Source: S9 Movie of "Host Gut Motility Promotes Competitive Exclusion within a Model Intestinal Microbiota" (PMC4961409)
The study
The authors colonise zebrafish larvae with two gut bacteria, Aeromonas and Vibrio, follow the populations by live imaging and plating, and ask how bacterial and host factors shape them. One host factor tested is the enteric nervous system, using fish mutant for ret, which encodes a receptor tyrosine kinase needed for that system to develop.

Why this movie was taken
It shows the intestine of a living ret mutant larva, 6 days post-fertilization and conventionally raised (not germ-free). A companion movie shows a wild-type larva of the same age. This is label-free differential interference contrast (DIC) microscopy, in greyscale, so no marker or colour reports anything and bacteria are not labelled. There is a single panel, a long strip along the intestine; which end is anterior is not stated. The printed clock runs from 0.0 to 60.0 s over 301 frames, about 0.2 s apart. White scale bar 50 µm.

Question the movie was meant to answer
Does the intestinal tissue move in a ret mutant larva, and if so where, in what pattern, how often and how far?

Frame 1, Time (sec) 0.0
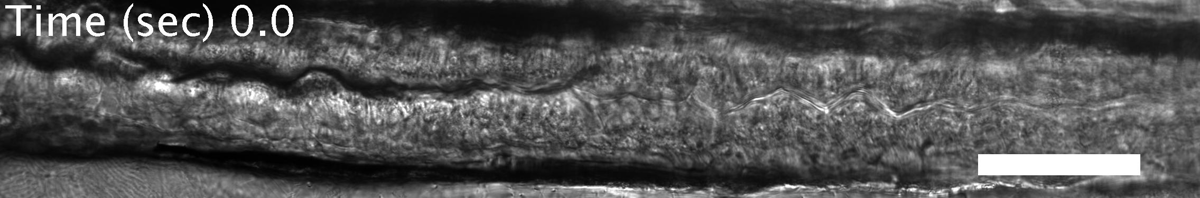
This is the gut of a living larva that should have few or no enteric neurons. It is a tube of epithelium folded around a lumen and wrapped in thin circular and longitudinal smooth muscle. In wild-type larvae of about this age, muscle contractions travel along the tube, mixing and moving its contents and resident bacteria. Smooth muscle can generate rhythm itself, probably helped by pacemaker interstitial cells, while enteric neurons tune the frequency, strength and coordination of the waves. Ret signalling lets neural crest-derived precursors survive and colonise the gut, so its loss tests what motility remains without that control. In other ret mutant larvae a day older, forward waves were rarer, slower and shorter, or missing, while the gut bulb moved almost continuously (PMC5130169). Motility may therefore be disturbed here, but the tissue need not be still.

Here the two epithelial walls lie close together, their fine cross-striped texture fitting tall, packed enterocytes. Between them the lumen is a narrow, wavy dark cleft along one part of the gut, with one wall bulging into it as a rounded fold. Farther along, it narrows to a thin zigzag line where the apical surfaces nearly touch. The gut therefore looks largely collapsed, with little content. The folds could be resting folds or part of a contraction; one frame cannot separate these, nor show whether anything moves.

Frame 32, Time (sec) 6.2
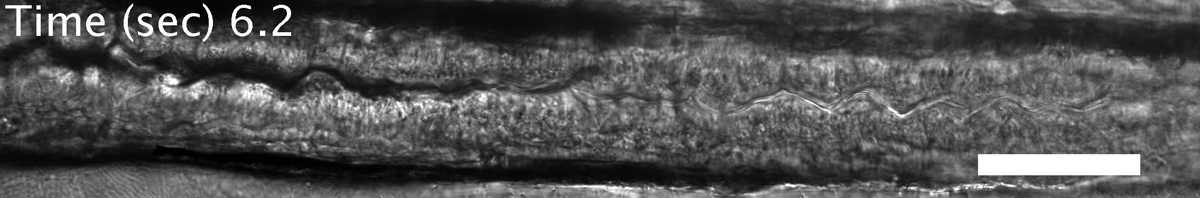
The mutant gut is moving, so muscle activity probably persists despite the expected loss of enteric neurons. The movement is local. At the end of the gut with the open cleft, the epithelium drifts slightly outward at first, then from about 3 s slides toward the middle of the imaged stretch, by roughly 8-10 µm by 6.2 s. Its folds become narrower and rounder as they move, and the material between them crowds together, which fits tissue being shortened along the gut axis. Longitudinal muscle could do this, though a contraction just outside the field, including a circular squeeze, could also push the wall in.

The opposite end moves the other way. Its tissue slides about 4-5 µm toward the middle, mostly before 3 s, and the apical surfaces buckle: the nearly straight lumen line extends its zigzag and stays folded. This shortening starts before the open-end push, so that push cannot drive it. It may be the end of a movement that began before recording, or separate muscle activity. The rounded fold and central zigzag barely move, so no wave has crossed the whole stretch, and one event cannot establish a rhythm.

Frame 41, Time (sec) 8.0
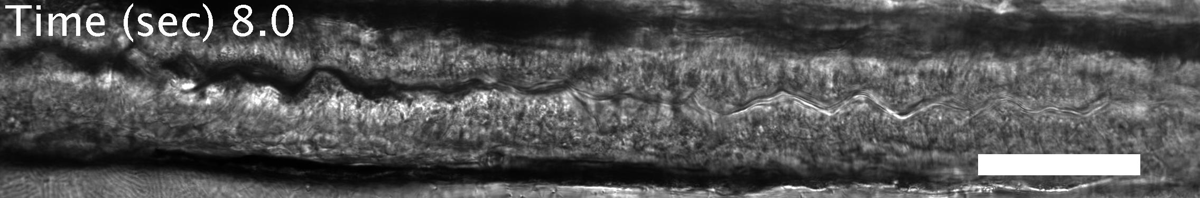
The gut wall keeps shortening near the end with the open cleft, and the contraction that began around 3 s has not yet swept along the tube. The luminal lining slides a further 4-5 µm toward the middle, slowing slightly just before 7 s and then moving fastest, at about 3 µm/s, from roughly 7.2 to 7.6 s. The rounded fold ahead nearly holds its place, moving only about 1 µm, so the epithelium between is compressed by roughly a tenth and its folds crowd together.

The lining moves farther than its base: the outer edge of the wall hardly shifts along the axis, and the enterocyte striations tilt, their apical ends leaning toward the middle. The wall is therefore shearing as well as shortening, probably as muscle drags a soft, folded epithelium, though tissue moving out of the focal plane could exaggerate the tilt. The distant zigzag lumen stays folded with little change. One push does not establish a rhythm.

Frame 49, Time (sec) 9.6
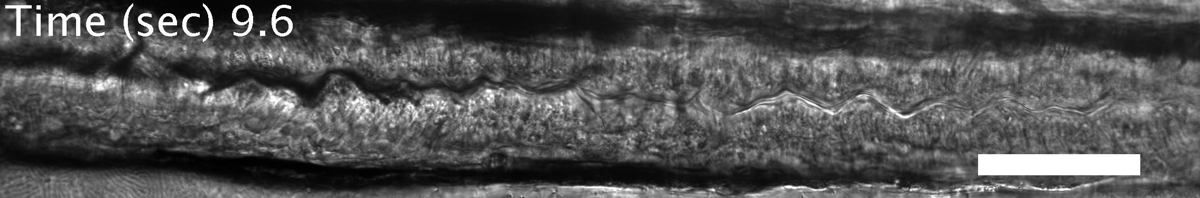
The contraction is now reaching farther along the mutant gut: the rounded fold, which had held its place, is itself carried toward the middle, by about 4 µm. The fold on the open-cleft side of it advances a little farther, roughly 5 µm, with no clear pause, so the flank between them steepens. Beyond the rounded fold, the next small fold shifts about 2 µm, and the central lumen and distant zigzag creep only about 1-1.5 µm. Displacement therefore fades with distance at this moment, and tissue ahead of the rounded fold is now being compressed too. The outermost tissue at the open-cleft end has almost stopped by 9.2 s, so the push has moved on from there.

Both epithelial walls travel together, so the tube is probably shortening as a unit, without one wall sliding past the other. Muscle activation could be spreading from cell to cell without enteric neurons, but a continuing pull or push from one end could also recruit the fold passively once the tissue behind it stiffens. Patches of granular texture sharpen in the wall opposite, so some tissue is also probably crossing the focal plane.

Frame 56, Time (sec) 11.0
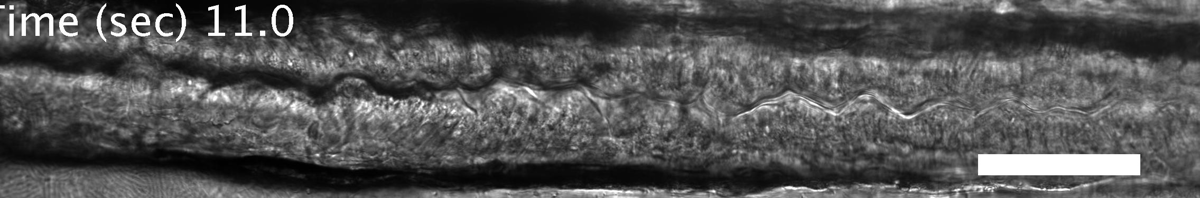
The contraction reaches farther along the mutant gut while its starting end begins to let go. The rounded fold travels another 3-4 µm toward the middle, mostly by 10.6 s, and the small fold ahead now moves by a similar amount and broadens. The central lumen begins to follow by about 2 µm, while the distant zigzag creeps by about 1 µm. Near the outermost part of the open-cleft end, both walls have stopped and begin to slip back, by roughly 2-4 µm. A push that advances in front while its origin reverses fits shortening that spreads along the tube, though compression passed on from behind remains possible.

Around the small fold the gut also thickens by about 2 µm as it shortens. Oblique creases sharpen in the wall and the dark cleft gives way to a thin bright line, so the epithelium is probably buckling and its apical surfaces may be closing together. Beneath the rounded fold, the wall's base moves only about 1 µm, so shear continues. A dark oval, perhaps a cell or nucleus, appears there and narrows, while the open-end folds blur. Tissue is therefore also moving through the focal plane, so part of these shape changes may not be true deformation.

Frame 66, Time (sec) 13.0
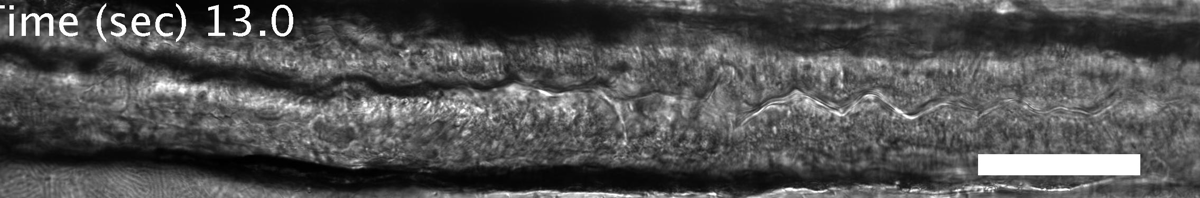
The contraction moves on along the mutant gut: its leading part now deforms the central stretch while the open-cleft end springs back. The small fold and the oblique crease beside it advance about 4-5 µm toward the distant zigzag, the crease lengthening and sharpening by about 12 s. The central lumen follows by about 3-4 µm and buckles upward from about 12.4 s. The zigzag beyond moves only about 1-2 µm at its near edge, so displacement still fades ahead of the front.

Behind, both walls at the open-cleft end slip back by roughly 2-5 µm. The rounded fold, between the two movements, stays roughly in place and flattens, and the small serrations of the wall beside it smooth out, so the tissue there is lengthening. Its muscle may be relaxing, or circular muscle may be squeezing the tube longer and driving tissue away on both sides. Simultaneous advance ahead and return behind argue against a steady push from the open end and favour activity travelling along the tube, though delayed elastic release could contribute. Blurring at the open end shows tissue leaving focus, so the flattening may be partly apparent.

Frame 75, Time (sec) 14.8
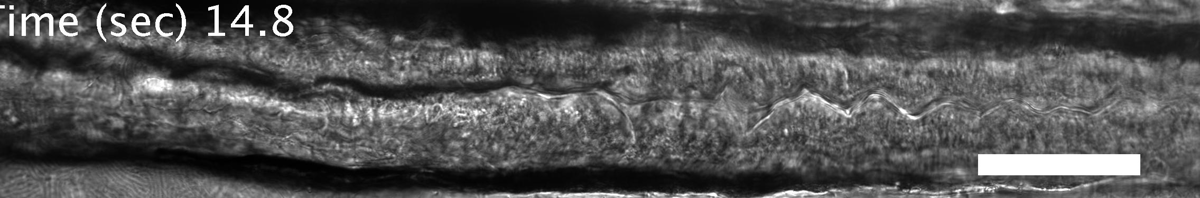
The leading part of the contraction now reaches the zigzag lumen. The long oblique crease moves about 2 µm farther along and becomes a smooth arc, while the nearest zigzag folds advance more, by roughly 3 µm. The next fold moves about 2 µm and the far folds barely move. The near zigzag is therefore being compressed against the folds beyond it, while the tissue between it and the crease is starting to stretch.

Behind, the rounded fold reverses: its trailing edge slips back toward the open-cleft end by roughly 4 µm, fastest from about 13.6 s, while the cleft ahead of it straightens. The open-cleft end itself goes back another 2 µm or so. The reversal has thus passed from the open end to the rounded fold, and the intervening wall is lengthening. Relaxing muscle and epithelial recoil would do this, as would a circular squeeze that drives tissue both ways. Either adds support for a travelling contraction over a steady push. However, the dark oval fades and fine lengthwise streaks appear in the wall there, so tissue crossing the focal plane may account for part of the apparent backward slip.

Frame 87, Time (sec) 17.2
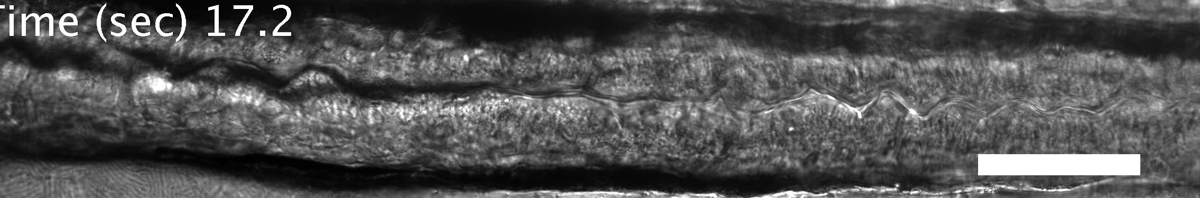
The zone of return has passed from the rounded fold into the central stretch, while the front of the contraction moves farther into the zigzag. The tissue from just beyond the rounded fold to the oblique crease slips back by roughly 4-6 µm toward the open-cleft end, now the largest movement in the gut. The rounded fold itself goes back another 3 µm or so, mostly by 16.4 s, and rises again into a distinct dome against the opposite wall. A flattened fold regaining its curvature fits elastic recoil of the epithelium as the underlying muscle lets go. Granular texture sharpening nearby warns that refocusing may exaggerate this.

Ahead, the two nearest zigzag folds advance about 2-3 µm the other way, mainly from about 16.0 s, while the farther folds move only 1-2 µm. The tissue between is therefore being stretched: its lumen line straightens, and the oblique crease shortens and fades, as expected if compression there is released. Return behind an advancing front further supports a travelling contraction without normal enteric control, though passive stress release could also contribute. No second contraction has yet appeared, so its frequency remains unknown.

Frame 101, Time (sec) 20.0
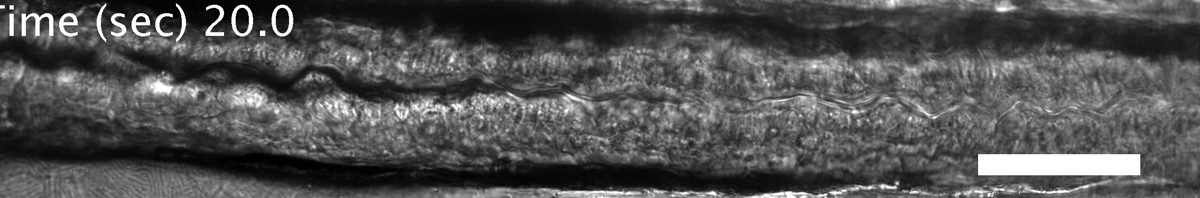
The returning zone has now swept through the central stretch and followed the contraction front into the zigzag. The central lumen slips back by roughly 4-7 µm toward the open-cleft end, and the first zigzag crest flattens and goes back about 5 µm, while the trough beyond it advances by about 3 µm. The tissue between them is stretching, and the farther folds shift slightly and sharpen as though gathering compression. The order of push, then return, seen earlier at the rounded fold thus repeats farther along with similar size, supporting a contraction that travels through muscle despite the expected lack of enteric neurons. Passive stress transfer remains possible.

Only the open-cleft side is settling. From about 18.2 s the straightened lumen line between it and the central stretch rises into a small fold, and this persists, probably as returning epithelium piles up against wall that has already stopped. The rounded fold's backward slip ends; its trailing edge instead edges about 1-2 µm toward the middle, then holds. That could be elastic rebound or a weak new push, though local refocusing also contributes, so a second contraction is not established.

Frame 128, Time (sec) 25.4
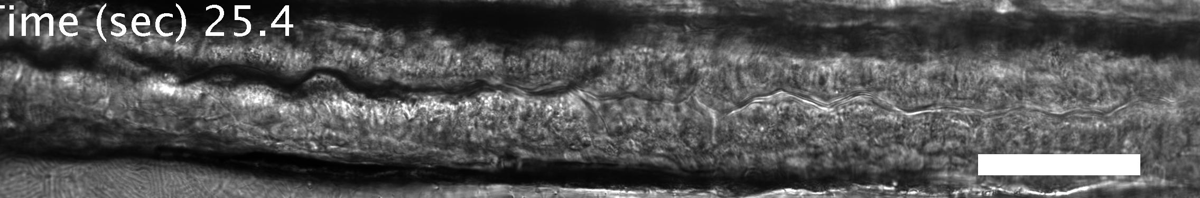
The returning zone reaches the near zigzag and then the far stretch. The near zigzag folds slip back toward the open-cleft end by roughly 5-9 µm, mostly between about 21 and 24.5 s. The far folds, which seemed to gather compression at 20 s, flatten into a nearly straight lumen line as the tissue beyond them moves 2-3 µm the other way, so the epithelium there is lengthening. This continues the push-then-return order seen earlier.

The central wall takes up the displaced tissue. An oblique crease reappears there by 20.8-21.8 s, and a second forms closer to the zigzag from about 22.8 s, deepening into a narrow cleft in the epithelium by 25.4 s. From about 23.5 s the wall from the rounded fold to the central stretch also creeps 2-3 µm toward the zigzag, adding to the squeeze. The open-cleft end stays nearly still, so this is not a fresh push from there but probably a rebound. Passive piling up of slack is probable, but local longitudinal muscle shortening could also draw the zigzag back. A second travelling wave is therefore not established. Bright patches entering focus beneath the far lumen suggest out-of-plane motion may exaggerate the flattening.

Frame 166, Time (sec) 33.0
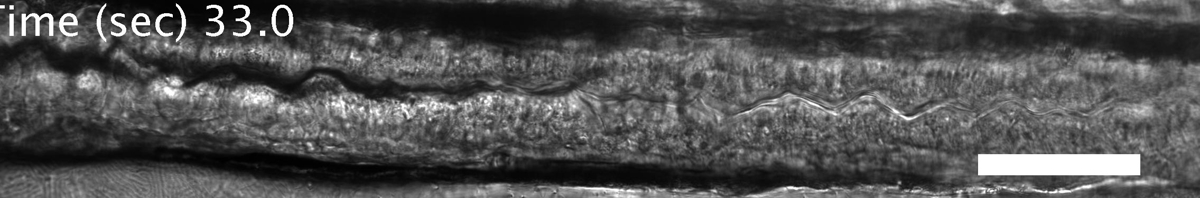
A second contraction is probably starting in the mutant gut. At the open-cleft end, the epithelium drifts outward by 1-2 µm until roughly 29 s, then reverses and slides 6-7 µm toward the middle by 33 s. Its surface gathers into rounded domes with a notch between them, while the deeper wall moves less, so it is again shortening and shearing. This repeats the outward-then-inward sequence of the first event, now about 27 s later. Smooth muscle could therefore be generating a slow rhythm without normal enteric neurons, but a single interval cannot prove regularity. The rounded fold has not moved, so propagation is not yet visible.

Meanwhile the first contraction is only now finishing at the opposite end. The far tissue slips 4-6 µm back toward the middle, fastest at about 28-29 s, and its lumen buckles back into a zigzag. This continues the return that passed through the near zigzag at about 23 s, so each contraction probably takes nearly a whole cycle to cross the imaged stretch. The same movement ended as the recording began, probably the tail of a still earlier cycle. The near zigzag advances about 2 µm, meeting this return, and the deep central cleft becomes shallow.

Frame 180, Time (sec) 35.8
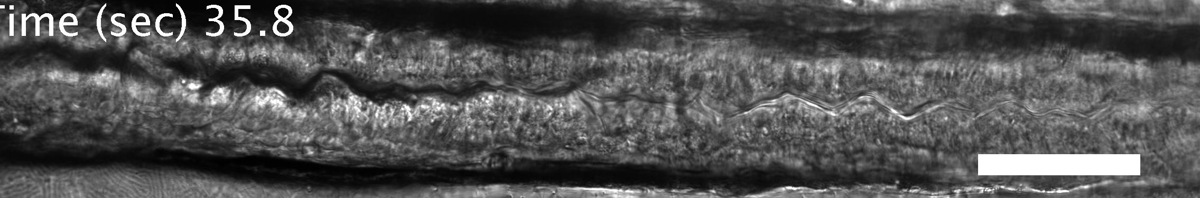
The second contraction continues in the mutant gut and is beginning to repeat the first one's course. The luminal lining on the open-cleft side slides another 6-7 µm toward the middle, without a clear pause and somewhat faster after about 35 s. The nearer fold ahead of it shifts only about 2 µm, and the rounded fold by at most about 1 µm. The epithelium between is therefore shortened by roughly a tenth, and the trough beside the rounded fold tightens. The central lumen and the zigzag hold still, so the front has not yet visibly passed the rounded fold.

The base of the wall barely follows, and the enterocyte striations lean toward the middle, so shear accompanies shortening again. A dark notch opens between two bright domes of the lining, probably a buckle, although tissue crossing the focal plane could also produce it. Similar starting place, direction and early sequence strengthen the case for recurrent muscle activity without normal enteric neurons, but two events cannot establish a regular rhythm.

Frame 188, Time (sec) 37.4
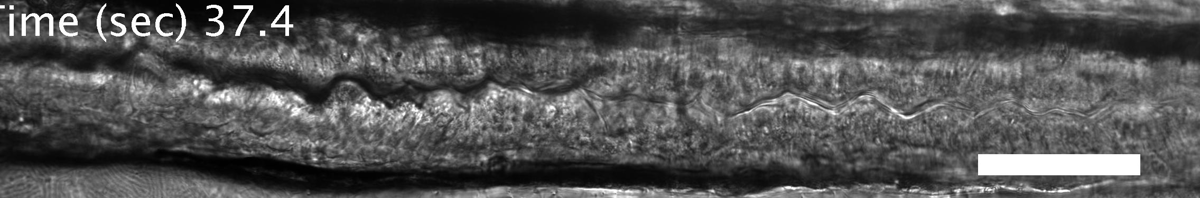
The second contraction has now recruited the rounded fold, repeating the key step of the first about 28 s later. The lining behind it moves first: until about 36.4 s the trough beside the fold tightens and deepens while the fold's crest moves only about 1-2 µm. The crest then follows, bringing its advance to roughly 4-5 µm by 37.4 s, and the gap behind it opens back to about its starting width. The tissue therefore compresses, then passes the displacement on. Fresh muscle activation beneath the fold could produce this, but so could a squeezed epithelium pushing its neighbour.

The wall's base shifts only about 1-2 µm against the lining's 5-6 µm, and the striations still lean forward, so shear persists. Just ahead, the small serrations deepen as compression enters them, while the central lumen and zigzag stay still. Matching intervals for onset and recruitment strengthen the case for a repeating, directional motor pattern without normal enteric neurons, although blurring at the open end limits what can be read there.

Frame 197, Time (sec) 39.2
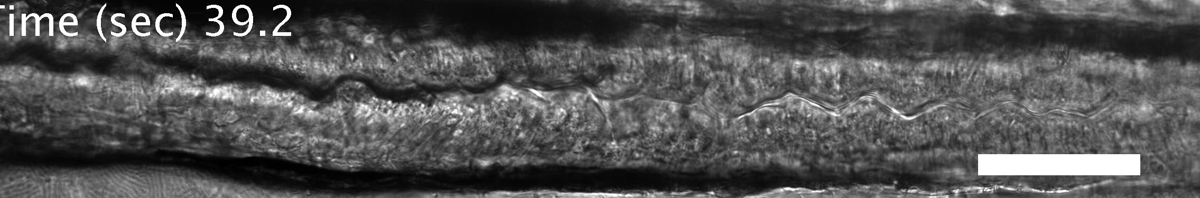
The second contraction has passed beyond the rounded fold into the small fold ahead, again repeating the first after about 28 s. The rounded fold has nearly stopped, advancing only about 1-2 µm, while the small fold moves roughly 3-4 µm toward the middle, mostly by 38.6 s. Beside it, the dark cleft gives way to thin bright lines and the oblique crease lengthens and sharpens, so the apical surfaces are probably closing together as the epithelium buckles. The crease shifts about 2 µm and the zigzag less than 1 µm, so displacement still fades ahead of the front.

Between the two folds, the serrations that had deepened now smooth out, suggesting that compression there is easing as it is passed forward. The striations below still lean toward the middle, so shear persists. At the open-cleft end the movement has already reversed: from about 38 s the lining and the opposite wall both slip back outward, by roughly 3-6 µm near the edge, although blurring limits tracking there. The start of the gut stretch thus lets go while the front still advances, as it did in the first event. This repeated sequence favours a muscle-driven, directional pattern without normal enteric neurons, but passive transfer remains possible.

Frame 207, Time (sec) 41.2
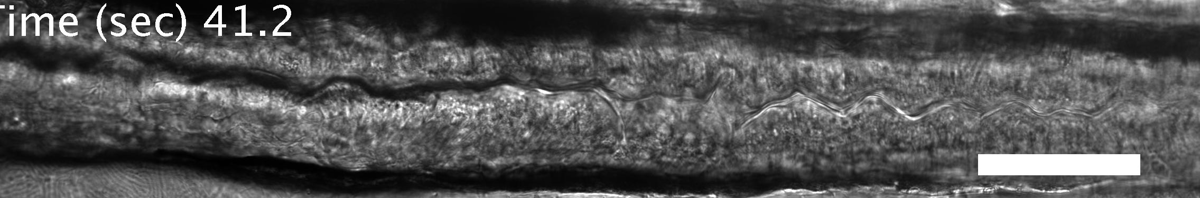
The second contraction has moved into the central stretch of the mutant gut, retracing the first about 28 s later. The oblique crease, which had shifted only about 2 µm by 39.2 s, now advances roughly 4 µm toward the zigzag and deepens into a smooth arc. The central lumen ahead of it buckles upward from about 40.2 s and steepens by 41.2 s, as the epithelium there is compressed. The near zigzag crests shift about 2 µm and the far folds about 1 µm, so displacement again fades ahead of the front.

Behind, the open-cleft end keeps slipping back, by another 3-4 µm. The rounded fold flattens and its crest goes back about 2 µm, while the cleft ahead of it straightens and the remaining serrations smooth out. This tissue is lengthening, probably as its muscle relaxes or as circular muscle squeezes it, although focus changes toward the open-cleft end could exaggerate the effect. Lengthening behind while compression advances again fits a travelling contraction better than a steady push. Muscle could sustain this without normal enteric neurons, but delayed elastic release is not excluded.

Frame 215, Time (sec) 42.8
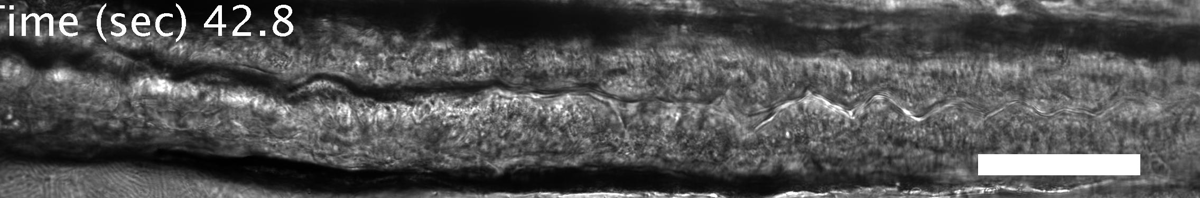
The second contraction has reached the zigzag lumen while the wall behind it recoils, again matching the first event about 28 s later. The nearest zigzag crest advances roughly 4 µm, mostly by 42.2 s, and the next by 2-3 µm, while the far folds hardly move. The trough before the first crest advances just as far, about 4-5 µm, so the first fold is carried forward whole and squeezed against the next. The central upward buckle flattens and the oblique crease fades and begins to slip back, so compression is probably easing there as it passes forward and the tissue between crease and zigzag stretches.

The rounded fold slips back steadily by about 4-5 µm toward the open-cleft end and regains a fuller dome. Texture in the opposite wall goes back by a similar amount, so both walls relax together. Recoil behind an advancing front again fits a contraction that travels through the muscle, probably without normal enteric neurons. Passive stress release could still drive part of it, and focus changes may exaggerate the dome.

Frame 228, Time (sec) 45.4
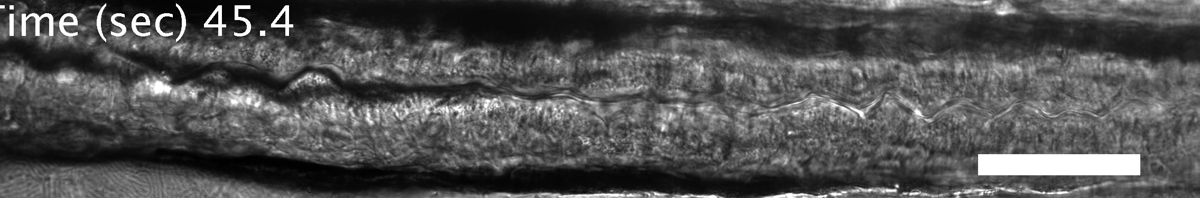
The second contraction is relaxing behind its front while the front squeezes weakly into the zigzag, again matching the first event about 28 s later. The rounded fold slips back another 3 µm or so toward the open-cleft end, then levels off at about 45 s as its flank steepens into a fuller dome. Granular cells in the opposite wall go back by a similar amount and stop together with it, so the two walls recoil as one tube.

The recoil now includes the small fold in the central stretch, which slips back several micrometres. Ahead, the trough and crest beyond the first zigzag crest advance about 3 µm, while the first crest makes little net progress and flattens; the farther folds barely move. The epithelium between is therefore stretched: its lumen line straightens and the oblique crease fades, although focus changes may contribute to the fading. Elastic recoil as muscle relaxes is probable, with the repeated timing favouring an intrinsic muscle or pacemaker rhythm over a chance movement. Passive stress transfer is still possible.

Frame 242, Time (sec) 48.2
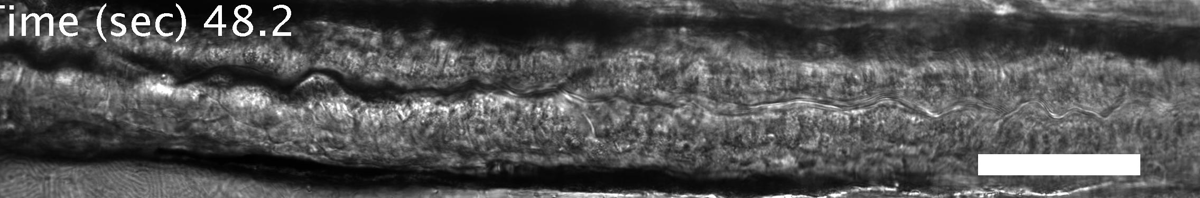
The relaxing zone of the second contraction has now followed its front into the zigzag, as the first did about 28 s earlier. The first zigzag crest flattens and slips back roughly 4-5 µm toward the open-cleft end, mostly after 46.4 s, and the central stretch just before it goes back as far, by about 4-7 µm. The deep trough farther along instead advances about 3 µm, so the epithelium between is stretched and its folds are pulled shallow. The far folds shift only slightly.

Behind, the rounded fold stops recoiling, moves about 1 µm back toward the middle, then holds. A similar small rebound ended the first recoil, so it may be a regular part of each cycle, elastic or weakly active, and not a chance refocusing. The central lumen again rises into a small fold, and from about 47 s a curved crease sharpens in the wall beneath it. The recoiling tissue is probably piling up slack against wall that has already settled, although local muscle shortening could add to it.

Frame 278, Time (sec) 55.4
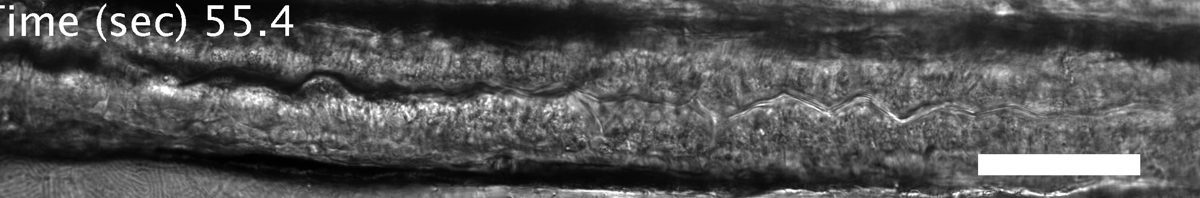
The second cycle is ending as the first did: the recoil behind the contraction spreads through the zigzag into the far stretch. The near folds slip back toward the open-cleft end by roughly 5-9 µm, mostly by 53 s, and the far folds flatten from about 50 s, so the epithelium there lengthens. Slack piles up at the central wall, where the first crease persists. A second crease appears beside the zigzag at about 50.6 s and deepens by 53 s, while the nearest folds steepen. The central wall, the first crest and this crease then creep about 2-3 µm the other way, a weak rebound.

Each step falls about 28 s after its counterpart, so this late recoil is probably part of a repeating cycle, whether elastic or helped by local muscle. By 55.4 s the recoil has entered the far stretch: its tissue slides toward the middle at 1-2 µm/s and the lumen just begins to buckle again. The rounded fold and open-cleft end stay nearly still. No third contraction is visible yet, so regularity still rests on two cycles.

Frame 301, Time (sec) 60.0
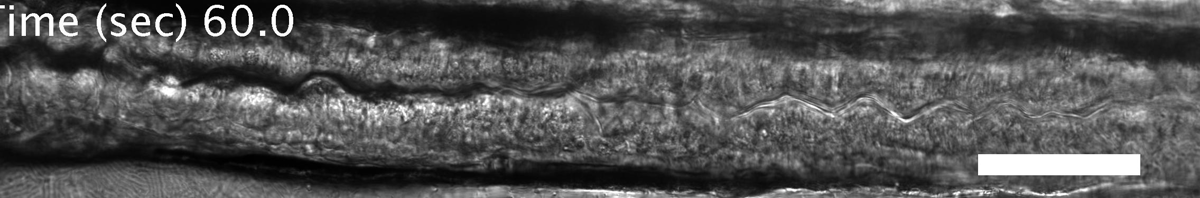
A third contraction is probably starting in the mutant gut, about 28 s after the second. At the open-cleft end the epithelium stays nearly still until about 57.6 s, then slides toward the middle by roughly 4-5 µm by 60 s. Its surface gathers into two rounded domes with a notch between them, as in the second event. Deeper tissue moves only about 2 µm, so shear again accompanies shortening, although blurring limits tracking here. The rounded fold has not moved, so propagation is not yet visible.

The second contraction is meanwhile finishing at the opposite end. The far tissue slides another 3-5 µm back toward the middle until about 58 s, rebuckling its lumen into a zigzag, as it did one cycle earlier. The recoil thus again leaves the far stretch as a new push enters at the other end, so the two are probably successive waves and not cause and effect. The cleft beside the near zigzag becomes shallower.

Three onsets about 27-28 s apart, close to two per minute, strengthen the case for a slow intrinsic rhythm, probably from muscle or pacemaker cells without normal enteric neurons. One larva over one minute cannot show what those neurons normally add; that requires wild-type comparison.

